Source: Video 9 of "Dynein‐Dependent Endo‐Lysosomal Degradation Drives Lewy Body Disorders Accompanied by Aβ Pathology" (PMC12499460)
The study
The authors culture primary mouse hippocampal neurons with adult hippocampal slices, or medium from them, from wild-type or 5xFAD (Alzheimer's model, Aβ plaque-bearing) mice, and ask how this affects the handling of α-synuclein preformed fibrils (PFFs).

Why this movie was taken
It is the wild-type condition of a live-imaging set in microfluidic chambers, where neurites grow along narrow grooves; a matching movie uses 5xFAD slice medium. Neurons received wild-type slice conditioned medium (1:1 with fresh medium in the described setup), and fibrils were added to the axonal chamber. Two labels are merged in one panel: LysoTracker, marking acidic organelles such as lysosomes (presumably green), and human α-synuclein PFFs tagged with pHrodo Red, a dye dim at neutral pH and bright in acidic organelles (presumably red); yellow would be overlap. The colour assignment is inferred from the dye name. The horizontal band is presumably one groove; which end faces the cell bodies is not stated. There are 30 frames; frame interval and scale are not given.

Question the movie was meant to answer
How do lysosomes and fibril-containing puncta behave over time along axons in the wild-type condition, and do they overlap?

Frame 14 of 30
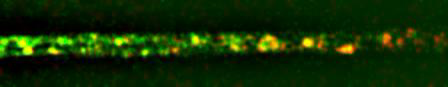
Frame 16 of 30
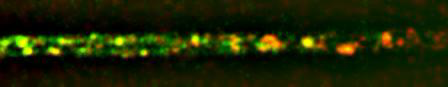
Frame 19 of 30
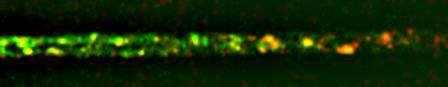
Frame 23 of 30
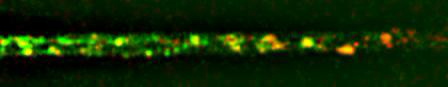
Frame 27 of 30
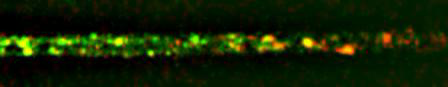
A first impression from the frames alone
A parked double-labelled organelle drifts back, steps the other way past its start, and parks again. Frames: the punctum keeps its site for most of the first half, edges slightly toward the dense end by frames 17-20, then moves toward the pHrodo-rich end in frames 21-24 by more than its own width and holds that place to frame 30. Around frames 22-23 the pHrodo signal trails the LysoTracker signal, then the two nearly coincide again. Its neighbours do not move, so the groove is not sliding. Knowledge: opposing dynein and kinesin, or a loose tether, can produce a reversal before a step. Inference: this is the best single case for fibrils and acidic lumen sharing one moving organelle; the brief label separation may come from sequential exposures, or it may be two coupled organelles, such as a fibril-bearing endosome towed by a lysosome.

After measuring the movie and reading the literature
A fibril-carrying acidic body backs up, then steps
In one bundle of nerve fibres, one acidic body carrying Parkinson's-type protein fibrils sat nearly still, crept back slightly, then hopped about one and a half of its own widths the other way and stopped; this is ordinary stop-start movement, seen once.

What cannot be tested comes first. There is no soma mark, motor inhibition, exposure order or simultaneous two-colour record, and the picture of Fig. S9 could not be opened. Cause and direction therefore remain inferred.

What is seen is one event: one of eight spots fitted, in one of four separate recordings. An acidic body stays near x = 144 px for sixteen frames, creeps back by less than 3 px, travels about 9 px the other way in frames 20-24, and rests near x = 150 to the end. The run is about one and a half spot widths; the net gain is just under one. Seven of seven control spots show no step, and image drift is too slow to explain it. Intermediate positions and steady mean brightness argue against one body fading while another appears, strongly in green and weakly in red.

Videos 7 and 8 are the red and green channels of the same recording. Both show the step, so the merge did not create it; they are not repeats. Videos 5, 6 and 12 gave no demonstrated repeat, but my automatic search missed this very spot in green, so it cannot show absence.

Fibril and acidic signals share a path, as expected if fibrils ride in or on an acidic organelle. Red flickers while green does not, which speaks against spill-over alone. A motor-driven run between pauses is the natural reading, not a tested one.

The label gap should not be built on. Red trails clearly in one frame, frame 22 (5 SD; frames 21 and 23 are 1.7 and 2.4). Against it: a parked frame shows about 3 SD, two control spots show gaps as large, compression blocks cut the spot at x = 144 and red at x = 148. A half-frame delay fits the run but fails on synthetic spots, does not suit the leftward creep, and finds no support in a fast Video 5 run with weak red. Sequential exposure, measurement error and two linked compartments all remain open.

The paper says wild-type puncta are actively transported and were hand-tracked; the passages read mention no reversal or gap, and Fig. 1H-M has no tracks. The nearest paper opened, PMC9118757, already tracked fibrils moving with LysoTracker organelles, with go and stop phases. Reversals after pauses are normal for cargo with opposing motors (PMC10662051). What is left as new is a single trace, of low interest.

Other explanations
1. Old spot fades while another appears at the new site: about 4%. For: blend fits are not far behind at frames 22-23. Against: intermediate positions and steady mean brightness.
2. Whole-groove slide or focus shift: about 1%. Against: 7 of 7 control spots steady.
3. Compression or display creating the step: about 2%. Against: both channel files show it and the new site holds seven frames. It may well distort creep and gap.
4. Spill-over making one label look like two: about 10%. For: paths nearly coincide. Against: red amplitude ranges 64-281 while green stays 212-276; centres part at frame 22.
5. Passive recoil or local neurite deformation: about 10%. Against: it overshoots and stays; measured control spots do not follow. Not tested directly.
For the label gap alone: measurement and compression error, about 30% (control spots show gaps as large; parked frame 25); two coupled or eccentric compartments, about 20% (one clear frame only).

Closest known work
Nearest: PMC9118757 (opened): labelled alpha-synuclein fibrils and LysoTracker tracked with simultaneous two-colour imaging in mouse cortical neurons; about 4% of moving fibrils moved with lysosomes at 24 h and 12-14% at 72 h; go and stop phases quantified. Same: fibrils moving with acidic organelles, stop-start. Differs: cortical cells, no slice medium, no grooves; no single reversal in the parts read. Left as new: only this one trace.
PMC12009960 (opened): fibrils in microchannels, most puncta stationary, 9 of 9 moving puncta retrograde in the timed set; human dopamine neurons, no lysosome label.
PMC4789229 (opened): fibrils carried both ways in axons, some overlapping Rab7 and LAMP1; amounts and fixed stains.
PMC10662051 (opened): vesicles with opposing motors run, pause and reverse; purified system.
PMC9452499 (opened): commentary on two-way lysosome movement.

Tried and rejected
Automatic tracking to get a base rate failed: in the wild-type red channel it listed 6 of 47 tracks with net shift above 5 px, including this spot, but its top six in green omit this spot, so it missed a case I can see; the counts for 5xFAD (2 of 29 green, 0 of 31 red) are not usable. Automatic red-green delay in Videos 5, 6, 9 and 12 gave values near zero, but most 'movers' were linking noise. Channel correlation in time showed no lag asymmetry in the grooves, where it is noise-dominated. Sub-frame delay failed its synthetic check. Spot replacement was fitted and lost. Opening the supplement as a figure failed.

